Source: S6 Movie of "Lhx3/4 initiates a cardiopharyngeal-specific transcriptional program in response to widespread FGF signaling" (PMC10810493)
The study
The authors work with embryos of the tunicate Ciona robusta, an invertebrate chordate. They ask how a widespread signal, FGF, produces different responses in different cell lineages, and test the homeobox transcription factor Lhx3/4 by knocking it down or expressing it where it is not normally used.

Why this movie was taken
It is an experimental embryo from the live-imaging set on the anterior neural plate, the dorsal anterior tissue that normally contributes to the anterior sensory vesicle and the palps. The embryo was electroporated with Dmrt>Lhx3/4, which drives Lhx3/4 in the anterior neural plate lineage, and Dmrt>GFP, which labels that lineage (shown here in grey). Control embryos with Dmrt>GFP are in separate movies. Live confocal Z-stacks, 20x, at 20-minute intervals, from Stage 15-16 (about 7 hours after fertilization) through Stage 25 (early larva); 12 frames. Dorsal side up, anterior to the left. Single panel; no clock or scale bar is visible in the first and last frames.

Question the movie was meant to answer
How do the GFP-labelled cells, individually and as a tissue, behave over time when Lhx3/4 is expressed in them?

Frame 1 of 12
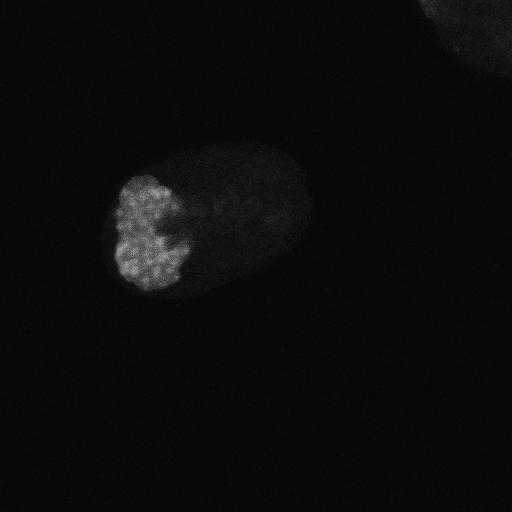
The anterior neural plate is still one coherent sheet at the head end of a Ciona embryo, in the late neurula to early tailbud period. From other work, the a-line cells here switch on Dmrt around gastrulation. FGF/MAPK signalling then helps divide them: cells with sustained signal tend toward anterior sensory vesicle, while more anterior cells with the signal reduced tend toward palps, the adhesive sensory organ. Normally these cells fold, rearrange and differentiate as a connected epithelium.

In this embryo the Dmrt enhancer also drives Lhx3/4, a homeobox factor used in other lineages. The test is whether it changes how the cells respond to FGF, and whether they then still behave as neural epithelium. GFP reports lineage, not the level of Lhx3/4 or of signalling.

So far the tissue looks intact. Small, closely packed GFP-positive cells span much of the anterior end in a roughly bilateral patch, with no labelled cells detached from it. Two posterior arms flank an unlabelled midline notch, probably where other neural plate cells sit. The faint oval body shows no extended tail. The uneven GFP probably reflects cell-to-cell differences in plasmid dose or cell depth. Any effect of Lhx3/4 on cell behaviour is not yet evident.

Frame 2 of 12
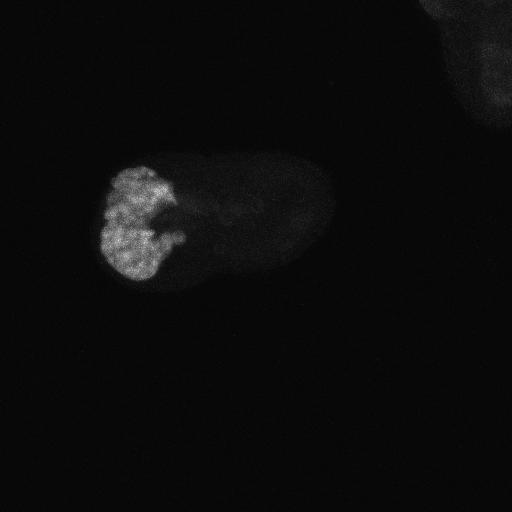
The embryo is starting to lengthen into a tailbud while its anterior neural plate bends as one connected tissue. The trunk-tail body is longer and has a slight waist behind the head. In *Ciona*, this elongation is driven largely by notochord cells intercalating, and those cells are unlabelled here, so the body axis seems to be extending despite Lhx3/4 in the head lineage.

Within the labelled sheet, the two posterior arms have become narrower and more tapered, and their tips lie slightly closer together across the unlabelled midline, giving a horseshoe outline. That fits neural folds drawing inward as the tube closes, though a small tilt of the embryo could contribute.

At the tip of one arm a GFP-positive cell now looks rounded and bead-like, still touching its neighbour. It may be rounding for division, sitting normally at the edge of the lineage, or loosening its contacts. One frame cannot separate these, and no cell has detached, so an Lhx3/4 effect remains unproven.

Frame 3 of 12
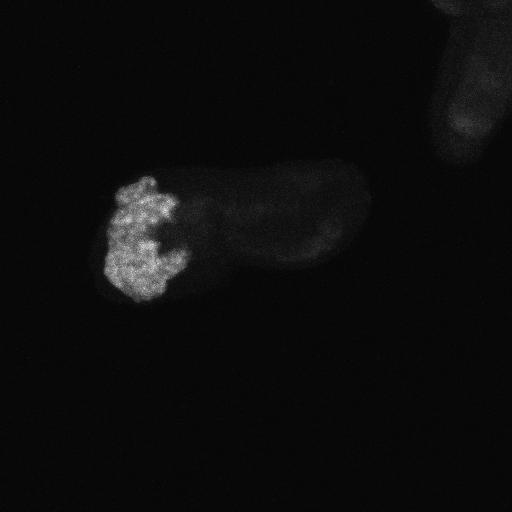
The embryo keeps extending its axis while the labelled anterior neural plate loses its smooth edge but stays connected. The body is clearly longer and the tail narrower behind the waist, so elongation continues with Lhx3/4 in the head lineage.

Within the GFP-positive tissue, cells are changing position or shape at the borders. At one lateral end a small lobe now stands out, set off by a cleft but still attached, and the posterior edge has become stepped. This could be ordinary rearrangement and division, or early weakening of cell contacts caused by Lhx3/4; the control movies would be needed to tell.

The bead-like cell of the last frame is no longer distinct: that arm ends in a broad, blunt group, which argues against that cell having detached. The arm tips have not drawn closer and the midline notch is, if anything, wider, so my earlier reading of progressive inward folding is weakened and tilt remains possible.

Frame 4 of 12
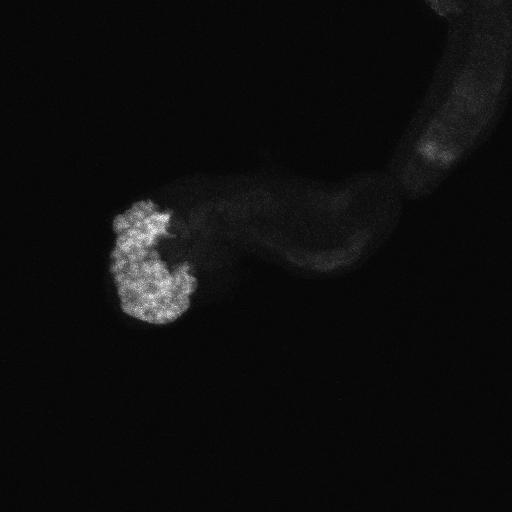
The embryo moves further into the tailbud period, its tail longer and now curved, while the anterior neural plate stays a packed sheet whose cells look no more separate than before. The bend could be normal tail flexion, some rolling of the body, or pushing against an obstacle, since the tip now meets a neighbouring embryo.

Within the GFP-positive tissue, the labelled area and its brightness keep rising, as expected if GFP accumulates while the cells spread or divide. The mottling of the sheet is about the same as at the start and its outer edge is no rougher, so there is no sign yet of cells rounding up under Lhx3/4. The cleft that set off the lateral lobe has become shallower, so it looks more like a passing rearrangement than the start of separation.

On that same side, cells at the inner edge of the arm now end in sharp points, one drawn out thinly into the unlabelled midline region. These may be protrusions or simply tapered cells at the fold. The opposite arm is blunt and turned inward. No labelled cell has left the tissue.

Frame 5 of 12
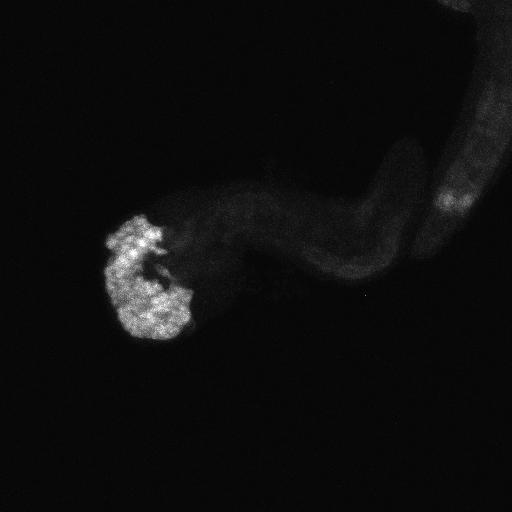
Cells at the inner edge of the anterior neural plate are now extending or stretching out of the compact sheet into the unlabelled midline region. The thin point noted in the last frame has become a blunt, finger-like process from the same arm. From the opposite arm, a dimmer, elongated GFP-positive cell or process now reaches across the notch toward it. Because the first process has lasted 20 minutes and thickened, active protrusion is a better reading than a tapered fold edge, though neural-fold cells bridging the midline during closure could look similar. Lhx3/4 might be loosening epithelial contacts or promoting motility, but only the controls can show whether this is abnormal.

Most labelled cells still hold together. The arm with the finger is narrower. The cleft on the posterior side of its lateral lobe has almost smoothed out, which supports a passing rearrangement, while an indentation on the lobe's anterior, outer side has deepened, leaving a bead-like bulge there. The cells of this edge are therefore shifting, not splitting along one line. No cell is clearly free; the dim strand seems still anchored at its base. The tail keeps lengthening and bends sharply, so axis extension continues.

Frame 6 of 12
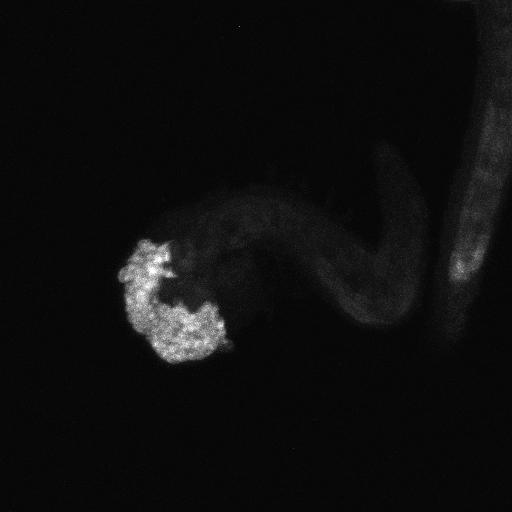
Single cells at the edges of the labelled anterior neural plate are becoming more distinct, while the core of the tissue still holds together. On the arm with the finger-like process, that process persists and a second, thinner spike now projects from the posterior corner. A GFP-positive cell bulges from its outer edge like a bead. At the far posterior edge of the opposite arm, a dim rounded cell, barely visible before, now stands out but still touches the tissue. Weakened adhesion or increased motility under Lhx3/4 would fit, as would rounding for division or, for the dim cell, low plasmid dose.

The strand that reached across the midline is gone, leaving short peaks on that inner edge, so it probably retracted or moved out of view. The notch is wider, which weakens my suggestion of fold cells bridging during closure, although the embryo has also shifted. The tail is longer and sharply bent, so axis extension continues. No labelled cell is clearly free.

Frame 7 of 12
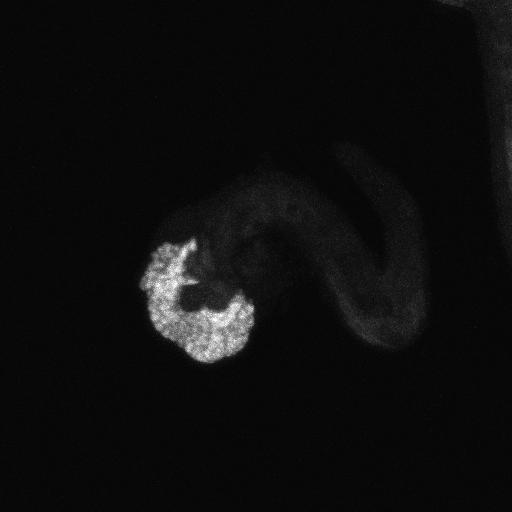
The anterior neural plate is bending into a more even horseshoe, while cells at its inner margin send out, or stretch into, longer projections. The sheet curves without drawing together: its labelled area has not shrunk and the space between the arms is larger, so the midline is not closing. The posterior-corner spike has become a longer, thicker extension. The finger beside it persists but now tapers to a sharp point. Both keep their bases in the sheet, so these cells appear elongated and protrusive, not free. Of the opposite arm's two inner peaks, the one nearer the anterior curve persists as a low bump, and the other has grown into the arm's narrow tip, angled toward the midline. These are therefore cells that keep their places in the margin.

Brighter GFP now lines much of the inner margin on both arms. Cells there may be elongating or stacking as the tissue folds, since overlapping cells would brighten a projection; higher GFP per cell is also possible.

The cleft between the arms on the outer edge has largely smoothed out, the outer bead is less prominent and the dim rounded cell is no longer visible. This weakens my suggestion of spreading loss of adhesion, though rotation could hide that cell. The tail is folded more tightly. Whether Lhx3/4 causes the protrusions still needs the controls.

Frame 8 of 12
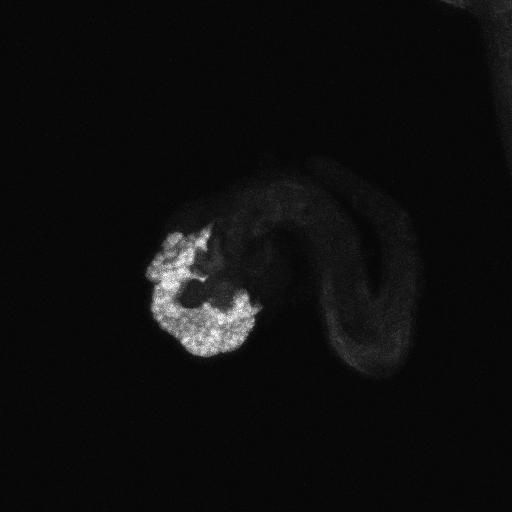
The anterior neural plate is loosening within one arm while cells at its margin stay protrusive. In the arm bearing the finger, the even sheet of the last frame has opened into lumpy, partly separated GFP-positive cells with dark gaps between them, and the outer indentation is back. The opposite arm and the anterior curve remain tightly packed, so the change is regional. Loss of cell-cell adhesion under Lhx3/4 would explain this, and so would unlabelled (mosaic) cells or folding that takes some cells out of view. I was too quick last time to play down loosening.

The posterior-corner cell now has a wide body tapering to a sharp tip that points toward the trunk, and the midline finger has thinned to a stalk with a small knob. A new short spike leaves the posterior edge of the opposite arm. Lasting and new projections on both sides favour active motility over passive stretching by folding. All still appear attached, so no cell has clearly migrated away.

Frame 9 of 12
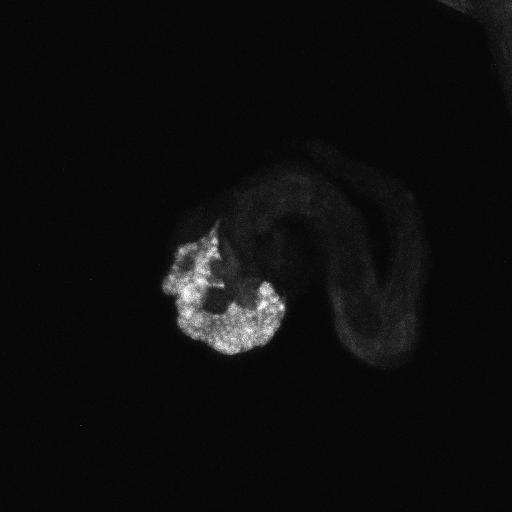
Cells in the loosened arm keep changing their contacts, and the posterior-corner cell is stretching further toward the trunk. Its broad body has narrowed and its tip has drawn out into a longer, thinner point, still continuous with the arm. A process aimed the same way for several frames fits directed protrusion under Lhx3/4, though it could also be a tether stretched as the tissue bends.

Beside it, the small gaps have given way to a rounder dark opening, now rimmed by GFP-positive cells. Cells pulling apart would produce this, as would an unlabelled cell or a small lumen among them. Because the labelled cells still join around it, they are remodelling contacts, not dispersing. A bead-like cell bulges at the outer edge but remains attached.

The midline finger persists as a short, knobbed rod. The opposite arm's spike is gone, leaving a bright spot at that edge, so that projection probably retracted or turned out of view; my claim of motility on both sides is weaker. The anterior curve stays compact, and no cell has clearly left.

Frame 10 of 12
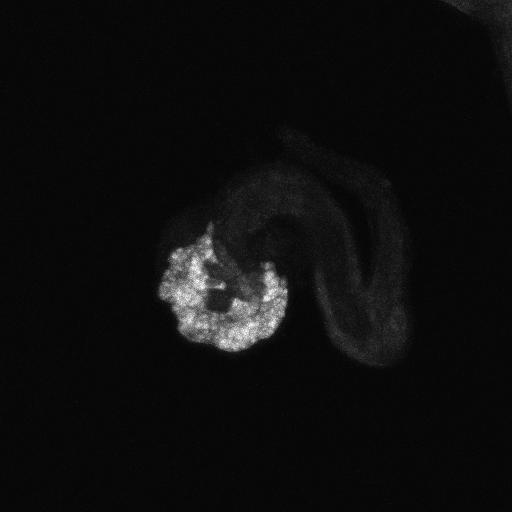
Cells in the loosened arm have closed ranks again, so this tissue is remodelling its contacts rather than steadily coming apart. The round opening is now filled by GFP-positive cells, leaving only a dimmer patch. Neighbours may have re-adhered or slid over an unlabelled cell, or a small lumen may have collapsed or turned out of view. My reading of loosening as lasting loss of adhesion is weakened, though the outer edge remains lumpy.

The posterior-corner process has stopped advancing: it reaches as far toward the trunk as before, but its shaft is dimmer, so the cell has stalled at full stretch or is thinning. One pause neither supports nor rules out directed migration. The midline finger persists with a clearer knob, still rooted in the arm.

A faint band of tissue now shows more strongly across the midline, from beneath the posterior-corner process to the opposite arm, closing off the open side of the notch behind the finger. It may be weakly labelled neural cells joining the two sides, or labelled cells lying deeper.

The opposite arm now reaches farther posteriorly as a narrower column of beaded cells. Convergent rearrangement or head rotation could produce this. No labelled cell has clearly left, and the tail remains tightly folded.

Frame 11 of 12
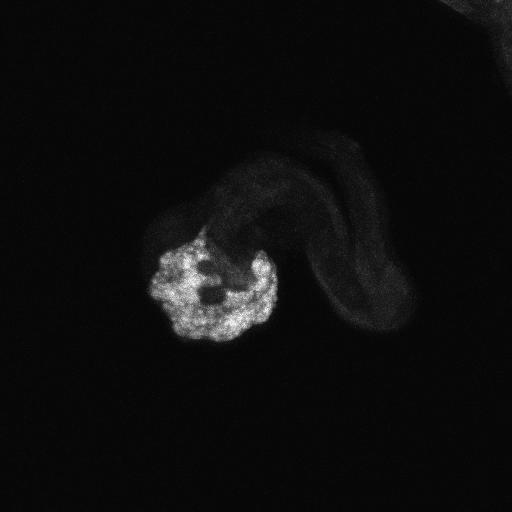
The anterior neural plate cells are remodelling the inner margin of the tissue rather than leaving it. The midline finger has lost its knob and become a broader, dimmer lobe that nearly meets the low bump on the facing margin, where the opposite arm joins the anterior curve, so the dark notch beside it is now almost an enclosed pocket. A second pocket, toward the posterior corner, has also become rounder. The finger cell may be spreading or gaining neighbours around unlabelled cells or a small cavity, though a change in tilt could also make these spaces look more closed. Its persistence at one site over several frames suggests a cell anchored among neighbours, which weakens my emphasis on motility.

The posterior-corner process has now shortened: its tip lies about a fifth closer to the finger than 20 minutes ago. After extending and then pausing, it has probably retracted, which counts against a cell migrating toward the trunk, although tilt could foreshorten it. The opposite arm's beaded end has consolidated into a smooth, rounded lobe, so those cells are probably packing more closely. The outer edge is still lumpy, but no labelled cell has clearly detached, and the tail stays folded.

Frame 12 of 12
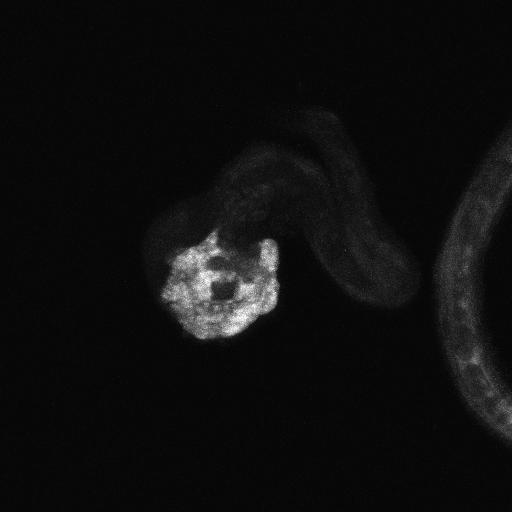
The anterior neural plate cells now form a ring around the larger midline pocket. The lobe from the finger joins the bump on the facing margin, which has been there since frame 6, and the pocket is bounded all round by GFP-positive cells, though the join is dimmer than the rest of the sheet. The pocket is what remains of the midline notch. Because it has lasted while its rim changed, it is probably a real unlabelled space or cell group, such as a lumen, an opening or mosaic cells; GFP alone cannot say which. The second pocket remains, with only a dim rim on its midline side.

The opposite arm's end has become a straighter, blunt column set off by a notch, so its cells may be rearranging lengthwise, though the head has also tilted. The posterior-corner process is broader and brighter but no longer, so directed migration remains unsupported.

Across the movie, the lineage stays in the head as connected tissue that protrudes and remodels, with no cell clearly escaping and no distinct palps recognisable. It also stays spread out: its labelled area ends larger than it began. In the two control movies the labelled notch closes early, and the tissue compacts and later forms blunt anterior projections. The failure to close and compact is therefore the clearest difference in this embryo, and fits a disturbed neural epithelium under Lhx3/4, although one embryo cannot show cause.

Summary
In *Ciona*, FGF/MAPK signalling normally helps divide the Dmrt-expressing anterior neural plate between anterior sensory vesicle and palps, while the tissue folds as an epithelium; neural tube closure runs from posterior to anterior [PMC12752508]. Here those cells also carry Dmrt>Lhx3/4. Times count from frame 1, taking 20 minutes per frame. From about 7 hours after fertilization this would reach only about 10.7 hours, short of Stage 24 (12 hours at 20°C, PMC9511217), so either the real intervals are longer or this embryo stops before Stage 25.

At 0 min the GFP-positive cells form a compact bilateral sheet. By 60 min (frame 4) the axis has lengthened, and the sheet is a packed horseshoe with pointed cells on one inner edge. By 120 min (frame 7) this edge bears two clear projections, and the midline notch is larger. By 160 min (frame 9) one arm has opened around a dark gap, and its posterior-corner cell has a long point toward the trunk. The gap closes by 180 min; the point holds its length until then and shortens by 200 min. By 220 min (frame 12) labelled cells ring a midline pocket. The lineage stays connected in the head, while the tail lengthens but folds sharply.

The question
This movie answers the question partly. Individually, some margin cells become elongated or protrusive (frames 4 to 9), and their projections extend, shorten or merge with neighbours. As a tissue, the lineage begins as a sheet (frame 1), bends into a horseshoe (frames 4 and 7), loosens locally (frames 8 and 9), then re-closes and forms a ring (frames 10 to 12). No labelled cell clearly detaches or migrates away, and I cannot recognise palps or a clear sensory vesicle.

The two Dmrt>GFP control movies differ mainly at the tissue level. Their labelled notch closes within about 40 to 100 minutes, the cells gather into a compact, bright mass, and blunt anterior projections, probably palps, appear later. Here the arms stay apart and the labelled area ends about 1.1 to 1.5 times its starting size, depending on how the edge is set. The two other Lhx3/4 embryos also lack clear palp-like projections, but their labelled tissue is more compact, so the wide horseshoe is not common to all. A pointed arm also borders the closing notch in one control, so projections alone are not evidence of an Lhx3/4 effect. The comparison supports failed folding and compaction, but it rests on few embryos, and neither Lhx3/4 nor FGF signalling is reported. Cell tracks, fates and divisions are unresolved at this interval.

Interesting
1. Projections cluster on the inner and posterior margins, mainly of one arm (frames 5 to 9). They could be active protrusions or cells stretched by folding. I am fairly sure they exist, but unsure of their cause. Membrane and F-actin reporters at one-minute intervals, in control and Lhx3/4 embryos, would separate these.

2. A gap in one arm opens and closes, while the midline notch narrows to a pocket ringed by labelled cells. These spaces may be lumens, unlabelled mosaic cells or an incompletely closed neural tube. One control also develops a dark centre, but inside a compact mass, so a lumen is possible here too. I am moderately sure that the pocket is real and unsure of its identity. A ubiquitous membrane marker, ZO-1 or aPKC staining and optical sections would show which.

3. The tail elongates but folds sharply (frames 5 to 12). Its tip met a neighbouring embryo around frame 4, just before the sharp bend, so mechanical constraint is a plausible cause; mounting, uneven tail growth or an indirect effect of the altered head remain possible. One other Lhx3/4 embryo bends its tail sharply without a visible neighbour. I am sure of the bend, and my confidence in any link to Lhx3/4 is low. Bend frequency in sibling controls, with notochord and muscle reporters, would test it.

